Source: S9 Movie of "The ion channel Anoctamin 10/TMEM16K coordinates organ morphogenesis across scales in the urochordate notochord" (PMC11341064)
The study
The authors use tissue-specific CRISPR/Cas9, drugs and quantitative live imaging to test what Ano10, a member of the Anoctamin family, does as the 40-cell notochord forms and becomes a tube.

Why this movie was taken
It belongs to a drug test run alongside the gene editing. The embryo was incubated in NPPB (100 µm as written in the caption), one of three blockers of calcium-activated chloride channels that were applied just before tubulogenesis; DMSO-treated embryos are the controls. Green is hCD4-GFP, marking the notochord cell plasma membrane. Magenta is Caveolin 1-mCherry, known to be enriched at the apical/luminal domain of notochord cells during tubulogenesis. Single panel, confocal time lapse, 21 frames; the printed clock runs from 00:00:00 to 10:00:00, read here as 10 h (about 30 min per frame). Anterior is probably to the left, as in the paper's related figure. No scale bar is visible.

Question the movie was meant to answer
How do notochord cell shape, cell arrangement and the Caveolin 1-marked domains change over the tubulogenesis period in the presence of NPPB, and do lumens form and develop?

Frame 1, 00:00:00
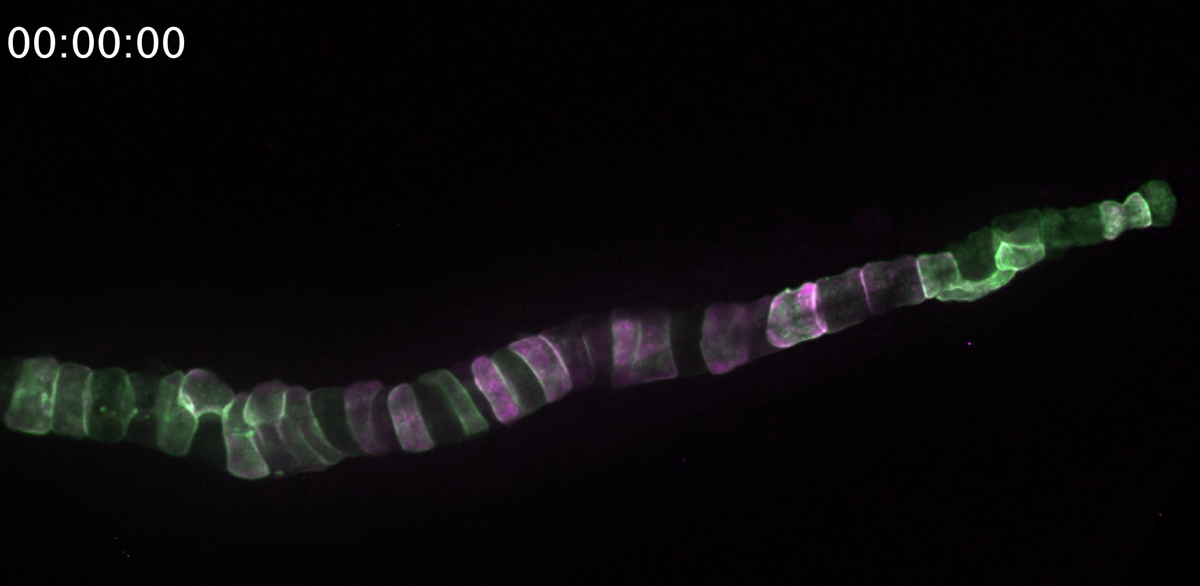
The notochord is a rod of 40 post-mitotic cells that stiffens the Ciona tail. In normal development the cells intercalate into single file and lengthen along the tail axis. Each then builds apical domains on the faces touching its neighbours, and fluid-filled extracellular lumens open there. The lumens grow as ions, water and membrane are delivered, and finally the cells crawl and reshape so the separate pockets fuse into one tube. Chloride exit through calcium-activated channels could help drive that fluid or regulate cell volume. NPPB tests this, though it also blocks other anion channels.

Here the notochord is at a pre-lumen stage. Most cells are stacked as single drums, those in the anterior half still short along the axis and several posterior ones closer to square. hCD4-GFP outlines abutting membranes with no lens-shaped gap between them. Caveolin 1 is spread through cell bodies and, in a few posterior cells, enriched across whole transverse faces, so it does not yet mark a discrete luminal spot. Labelling differs from cell to cell, probably from mosaic transgene inheritance. The file is already irregular: wedge-shaped cells overlap anteriorly, and posteriorly one thin cell curves beneath its neighbour. This disorder may predate the drug, so later lumen defects there need cautious reading.

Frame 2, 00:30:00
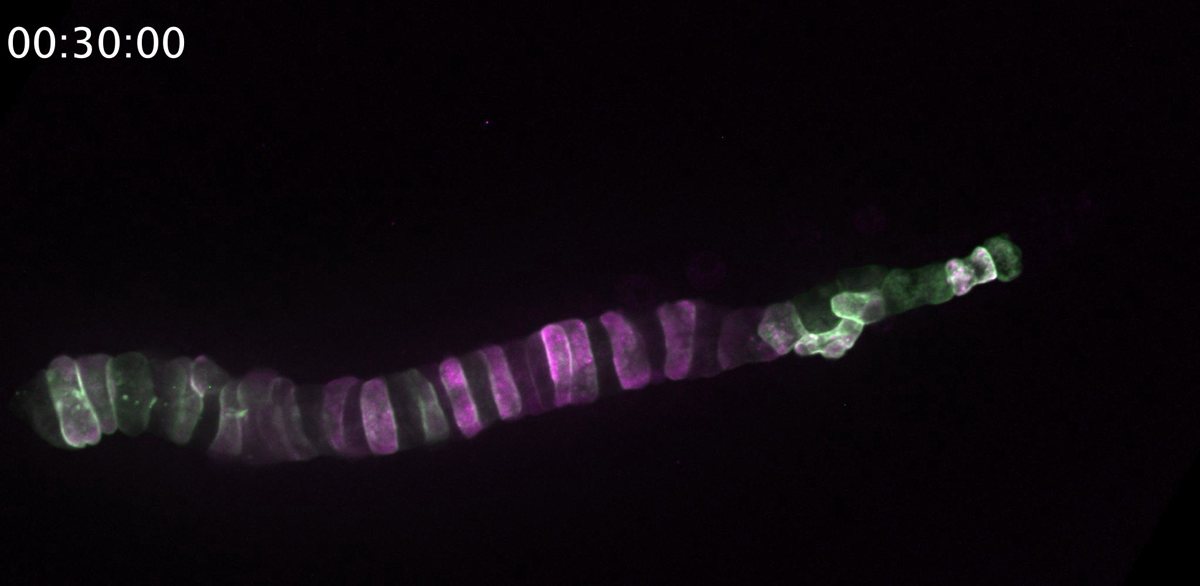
The notochord has shortened and thickened, the reverse of the elongation expected before tubulogenesis. From the anterior cell with bright hCD4-GFP puncta to the tail tip, the rod is about one-sixth shorter, but unevenly so. Drums in the posterior half of the mid-notochord sit about 30% closer together and some stand clearly taller, those farther anterior are squeezed less, and the stretch from just ahead of the misaligned group to the tip keeps its length. Tilting the tail would not widen the cells, and faint Caveolin 1-positive bodies alongside, probably flank cells, do not draw closer together. The notochord has therefore probably compressed within its surroundings rather than been carried by a muscle twitch. In Ciona, an equatorial actomyosin ring lengthens these cells at constant volume (PMC3913557), so lost squeezing or sheath constraint could let drums relax outward. Altered volume control under NPPB remains possible.

Posteriorly, the thin cell beneath its neighbour has bunched into a lobed shape, as if buckled, so the misalignment persists. Caveolin 1 remains across cell bodies, and the strong transverse-face enrichment seen in posterior cells is no longer distinct. Neighbours still abut with no lens-shaped pocket, so no lumen has opened.

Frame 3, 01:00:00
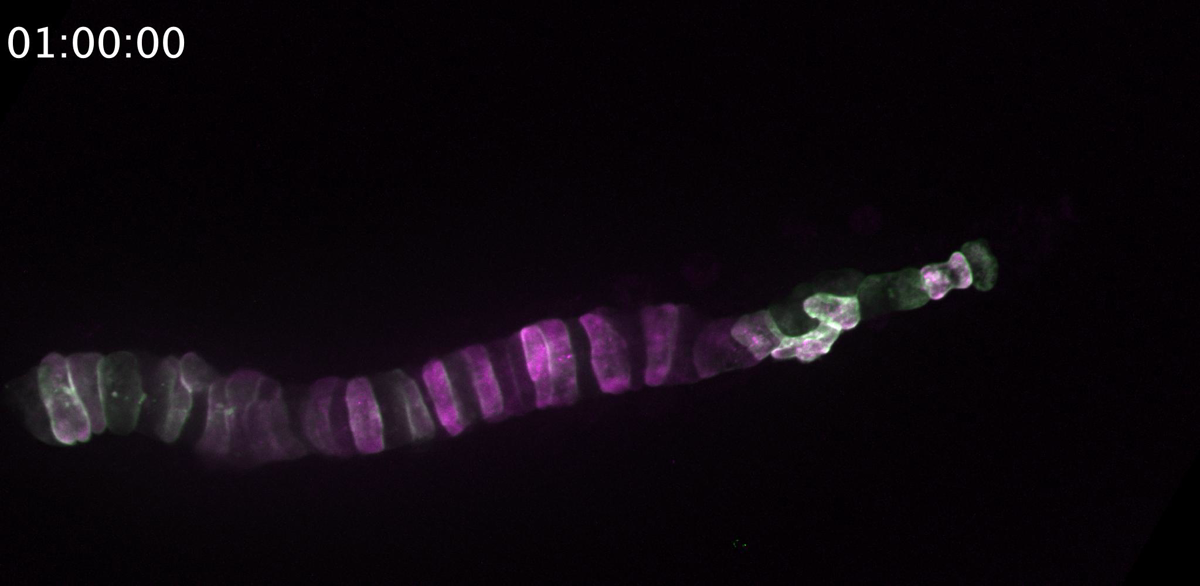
The notochord has nearly stopped shortening but has not recovered its length. From the bright anterior cell to the tail tip it loses only about 2%, and mid-notochord cells keep their thin, tall drum shape. A brief muscle twitch should have relaxed by now, and the faint bodies along the flank still keep their spacing, so lasting contraction of the whole tail is also unlikely. The compressed state more probably belongs to the notochord itself, through lost cell tension, a looser sheath or altered cell volume. The final cell at the tip has flattened further along the axis, and the misaligned posterior cells stay bunched together rather than intercalating.

One mid-notochord cell now has a few bright Caveolin 1 puncta halfway up, near its posterior face. They could be vesicles heading for a future apical domain, but also endocytic clusters or reporter aggregates, and neighbouring drums show nothing similar. Elsewhere Caveolin 1 remains diffuse, and abutting labelled membranes have not separated. The dark intervals span whole drums, so they are probably poorly labelled cells rather than lumens.

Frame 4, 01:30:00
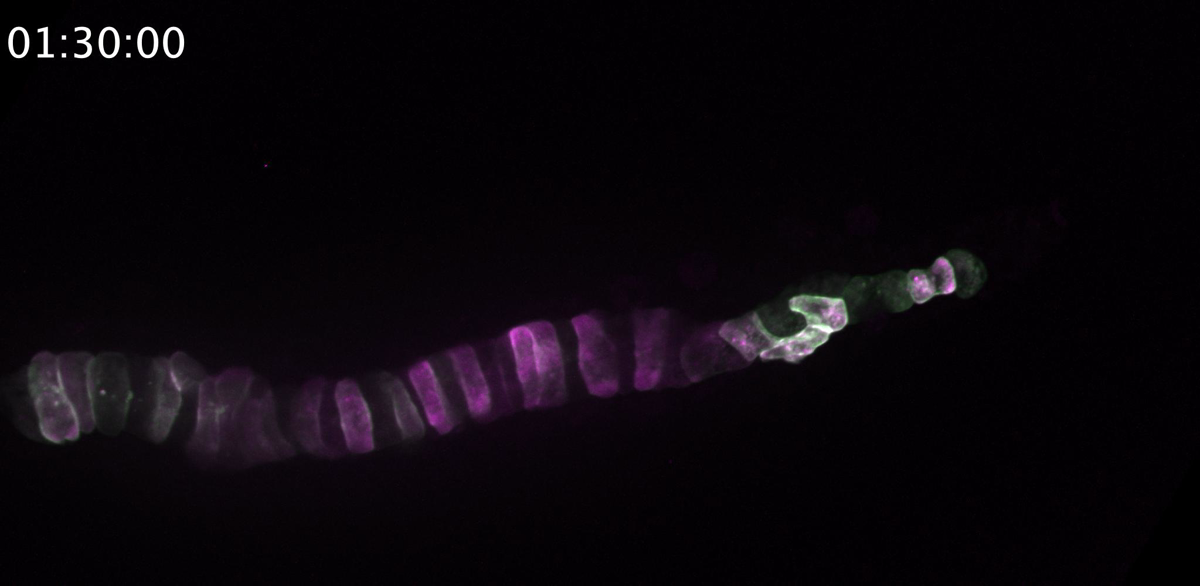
The notochord has settled at its compressed length. The distance from the bright anterior cell to the tail tip is essentially unchanged, and mid-notochord drums keep their thin, tall proportions. The shortening was therefore an early episode followed by a stable state, without the elongation expected before tubulogenesis, although a pause of this length could still be a delay.

The Caveolin 1 puncta in the mid-notochord cell are gone, leaving diffuse signal. They were thus not the start of a lasting apical domain there. Transient vesicles that dispersed or fused, or moved out of the imaged depth, would fit better.

Posterior cells are still changing shape. The flattened tip cell has rounded up, and the two cells ahead of it look more rounded, with patchy internal Caveolin 1. The misaligned cells have become more angular and curve around a poorly labelled neighbour, still side by side rather than in single file. That enclosed dark area is probably a cell, as before, and no lens-shaped lumen has opened.

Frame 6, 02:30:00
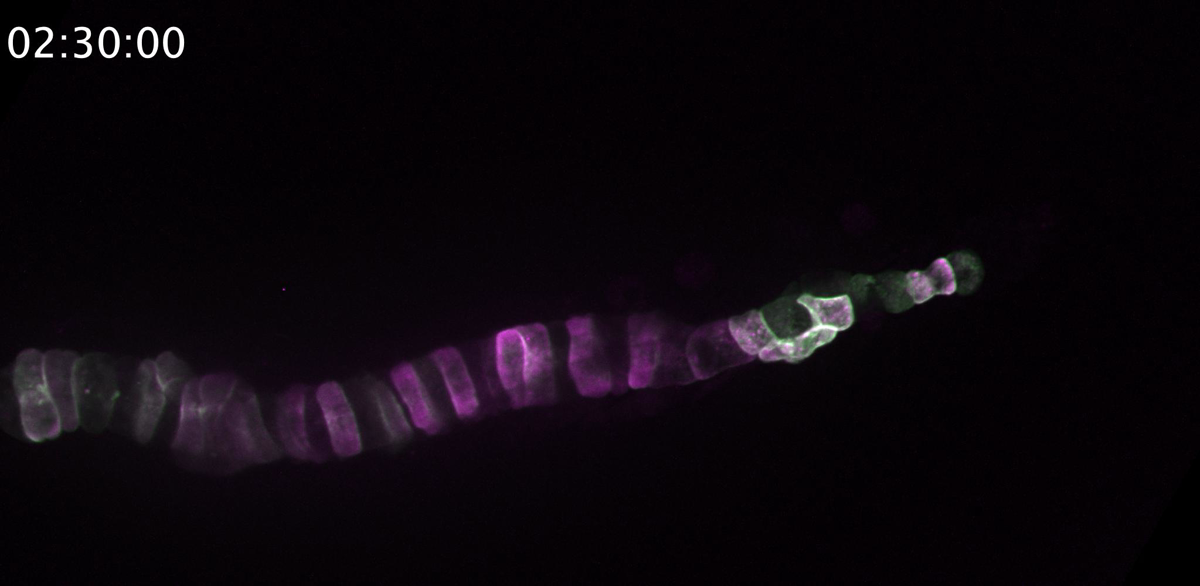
The notochord has regained only about 1% of its length. The gain lies just ahead of the misaligned posterior cells, where one cell now extends farther along the axis. Most mid-notochord drums stay thin and tall, so this is a local reshaping rather than whole-rod elongation.

The clearer change is in Caveolin 1. Some cells are probably moving it from the interior to the cortex. The cell beside the tip cell had patchy internal signal and now shows it mainly along its edges, especially its face against the tip cell. One mid-notochord drum and the cell ahead of the misaligned group also have brighter rims around darker centres. This could precede apical polarisation, but no single luminal spot has formed, and a nucleus or a focus shift could darken the centre.

The misaligned cells still wrap their poorly labelled neighbour, whose rounded, faint membrane signal strengthens its reading as a cell. No lens-shaped lumen is visible between abutting labelled membranes. In the study's DMSO control movie, domed luminal membranes already bulge between neighbours at this clock time, so this notochord lags, although the two embryos may not have started at the same stage.

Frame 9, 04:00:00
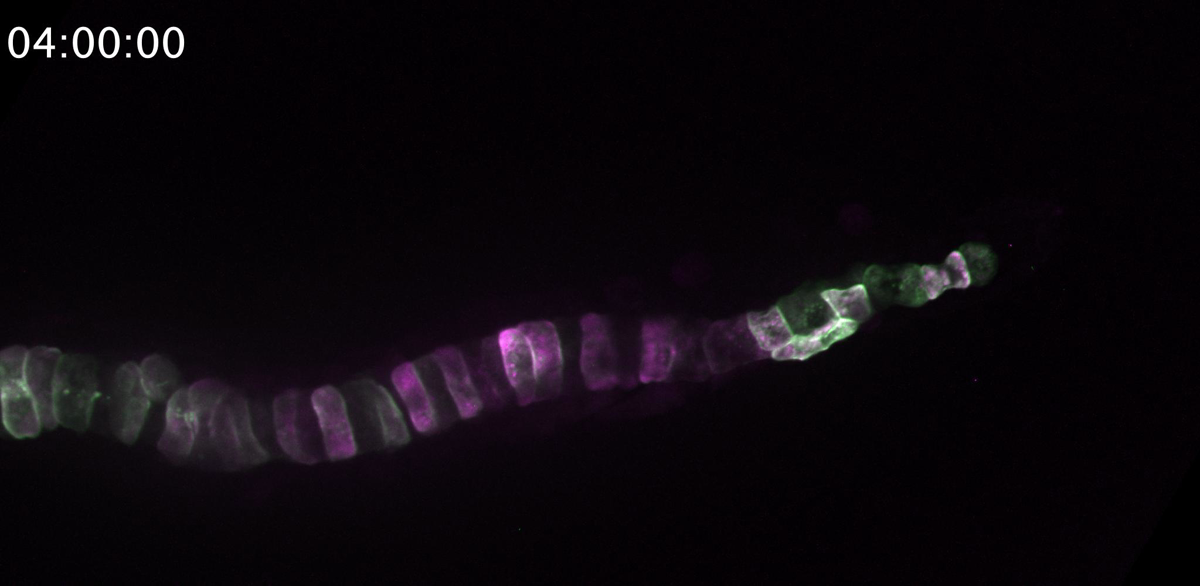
The notochord is now lengthening slowly. The distance from the anterior cell with bright hCD4-GFP puncta to the tail tip grows by about 4%, shared between the anterior half and part of the mid-notochord, so this is broader than the earlier local reshaping. Most drums remain tall and thin, so the rod has recovered only part of its initial loss.

One mid-notochord drum has gained a small Caveolin 1 focus halfway up its posterior face, faint at first and still present half an hour later. That is where a luminal domain would be expected, but no gap opens beside it and vesicle clustering remains possible. The rim in the cell ahead of the misaligned group has faded, weakening my reading of it as a prelude to polarisation.

The lower misaligned cell stretches along the axis without entering single file. Its enclosed neighbour now shows granular hCD4-GFP, probably endomembranes, further evidence against a lumen. Overall, growth has resumed without visible lumen opening.

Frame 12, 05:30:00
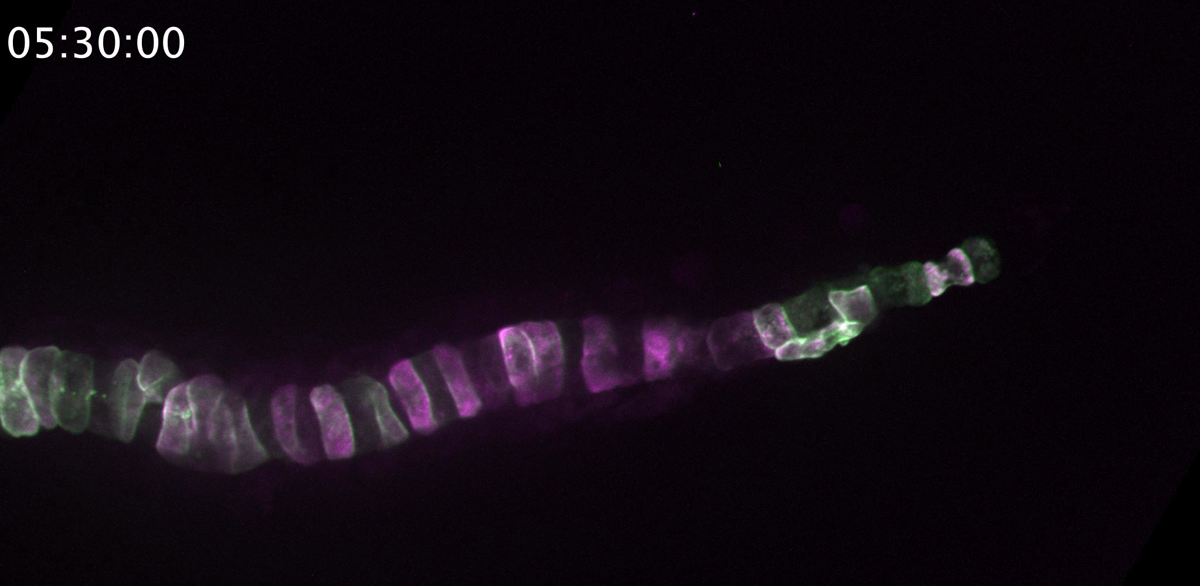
The slow lengthening has stalled: from the anterior cell with bright hCD4-GFP puncta to the tail tip, the notochord gains less than 1% in 90 minutes. My earlier statement that growth had resumed now looks like a limited recovery.

Local reshaping continues. Near the posterior end of the mid-notochord, the next labelled cell has gathered Caveolin 1 into a broad central patch and tapers posteriorly. Its mid-height posterior focus has weakened but remains as a small spot at the same contact, so some local trafficking there may persist. The patch itself is not confined to a transverse face, so endomembrane accumulation or cell contraction also fits. The drum ahead keeps a concave posterior face that was already present before this interval. A neighbour pressing in could cause this, and so could a poorly labelled nucleus, which in Ciona notochord cells normally lies against the posterior membrane (PMC3913557). A small lumen cannot be excluded there.

Anteriorly, hCD4-GFP puncta persist near mid-height, where lumens normally form, without matching Caveolin 1 enrichment or a visible gap. A rounded cell remains off the file and the posterior cells stay side by side, so neither alignment nor clear lumen opening has advanced.

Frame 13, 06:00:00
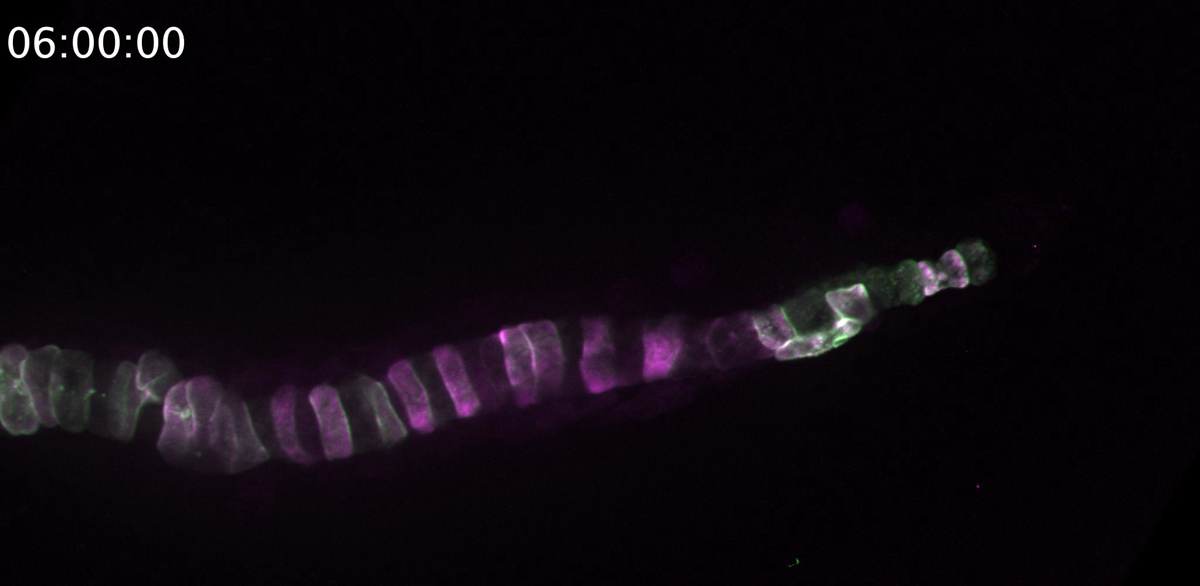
The notochord is holding its stalled length. The span from the anterior hCD4-GFP puncta to the tail tip changes by under 1%, and most drums stay tall and thin. What movement remains is individual cells adjusting against their neighbours.

The posterior mid-notochord cell with the Caveolin 1 patch has lost its posterior taper and become blockier, with Caveolin 1 now filling most of its body. This weakens the idea that the patch was heading for an apical domain and favours cell contraction or a general internal pool. The drum ahead keeps its concave posterior face without a Caveolin 1 focus there, so a lumen gains no support. Farther anterior, another cell's brightest Caveolin 1 lies at its outer corner, away from the mid-height site where lumens normally form.

Just ahead of the tip, cells look rounder, with deeper notches between them, perhaps from cortical tension or weaker adhesion. Anteriorly, mid-height hCD4-GFP puncta persist without visible gaps, and the rounded cell remains off the file.

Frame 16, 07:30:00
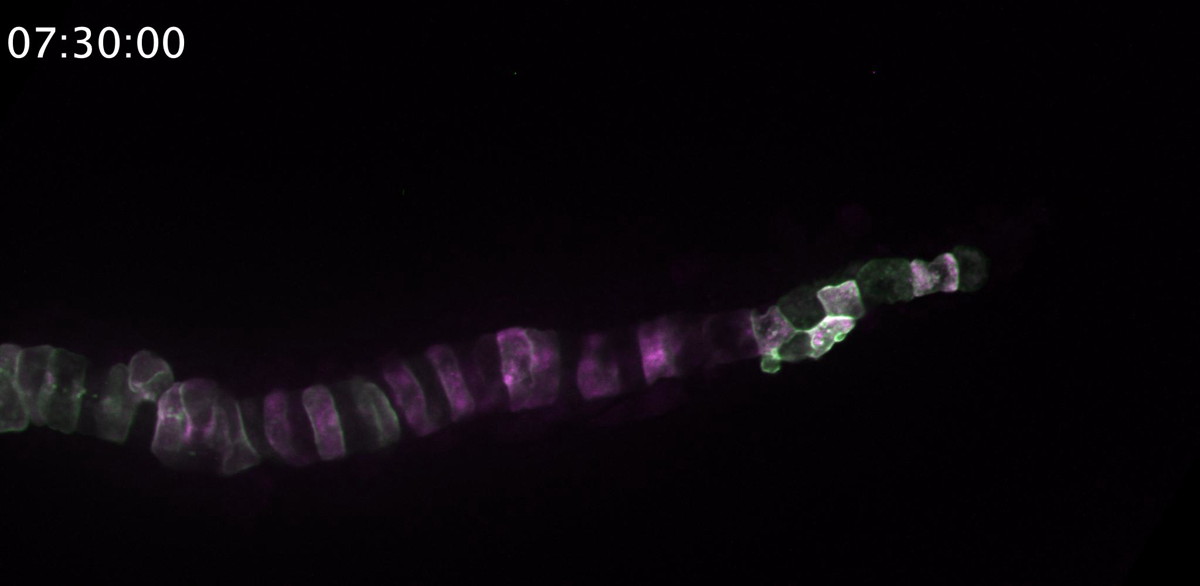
The notochord is still reshaping cells without lengthening: from the anterior hCD4-GFP puncta to the tail tip, its span changes by under 1% in 90 minutes. The strongest shape change is in the misaligned posterior group. The lower, elongated labelled cell gives way to a compact bright cell with a dimmer outlined compartment in front. That compartment is as weakly labelled as the poorly labelled neighbour above it and well above background, so it is probably a cell exposed as the bright one contracts, rather than a lumen. Division is unlikely in post-mitotic cells. A membrane-bounded bud appears at the anterior end of this group and rounds up, possibly a bleb or a piece of cell squeezed out. It lies on the outer flank, not between apposed faces, so it is not a lumen.

Caveolin 1 meanwhile concentrates at some contacts. In the anterior overlapping group, it forms short streaks along internal boundaries, rising more than the membrane reporter. In the posterior mid-notochord, a focus brightens halfway up one cell's posterior face, the same contact as the earlier focus, then fades. The drum ahead still has a concave posterior face, with a weak Caveolin 1 spot now on its rim. These sites suit early apical domains, but no lumen is visible beside them.

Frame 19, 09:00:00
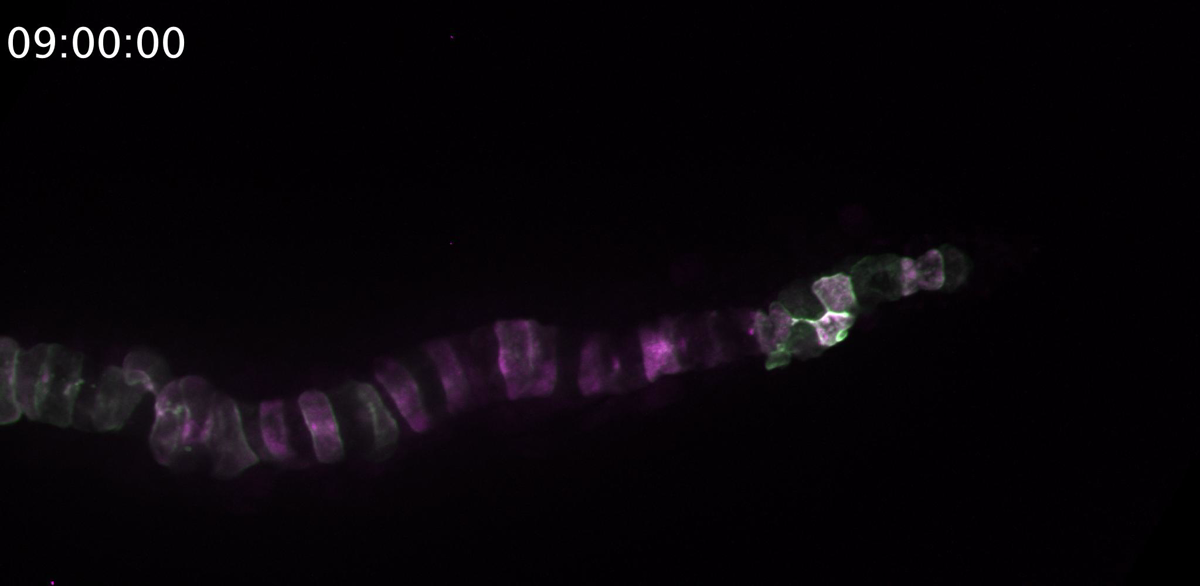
The notochord remains stalled. Its span from the anterior hCD4-GFP puncta to the tail tip shortens by about 2%, partly because the rod bows more deeply at the anterior overlapping group, while cells keep adjusting against their neighbours. Posteriorly, the lower bright cell becomes more compact, and the outlined bud beside the misaligned group changes from round to angular to elongated without being reabsorbed. Blebs of normal Ciona notochord cells retract within about three minutes (PMC3913557), so a lasting protrusion or pinched-off fragment is now likelier. A smaller ring on the bright cell's outer edge also persists, perhaps a second bulge or a membrane fold.

The best candidate yet for an apical site is on the concave posterior face of a posterior mid-notochord drum. A compact Caveolin 1 focus there, short and transverse, strengthens at each step from 08:00 and gathers membrane reporter too. The next cell back keeps a weaker focus on its posterior face, the anterior overlapping group keeps its Caveolin 1 streaks, and a small focus sits near mid-height on the cell ahead of the misaligned group. Polarised trafficking may therefore continue at several contacts, though aggregates remain possible. No visible gap opens beside any of them, so any polarisation has not progressed to detectable lumen opening.

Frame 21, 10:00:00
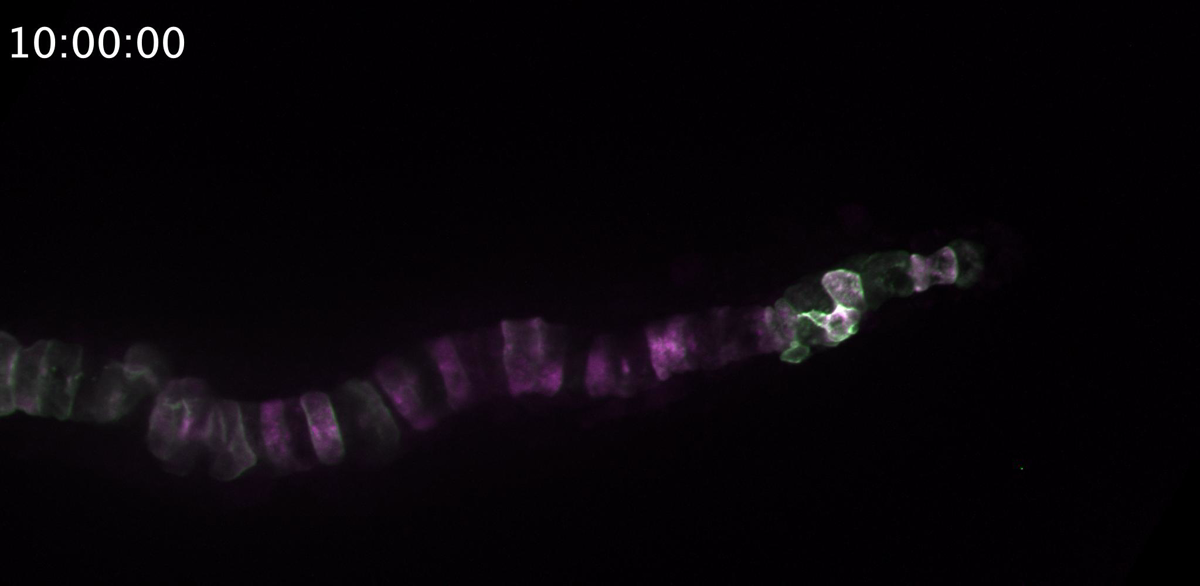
The notochord ends the movie as a compressed rod with no recognisable lumen. Its span from the anterior hCD4-GFP puncta to the tail tip gains only 1–2%, which a small tail shift could explain, and it bows still more at the anterior overlapping group.

The Caveolin 1 focus ahead of the misaligned group spreads into a weak patch within half an hour, so it was not a stable domain. The focus on the mid-notochord drum's posterior face does last: it peaks at 09:30 and is still distinct now, two hours after it became clear. The streaks in the anterior overlapping group also remain. These contacts may be partly polarised, but no gap opens beside them.

In the misaligned group, the bright cell rounds up around a darker centre, probably its nucleus or a vacuole. The hCD4-GFP boundary ahead of it splits into strands around tiny dark spaces. Membrane folds or protrusions fit, and a small intercellular gap is possible, but Caveolin 1 shows no distinct focus there. The flank bud persists, favouring a lasting protrusion or fragment over a bleb.

By this clock time the study's DMSO control embryo has a continuous tube. NPPB may block lumen opening or stall an earlier step, but the early disorder and compression here, in one embryo, prevent separating these.

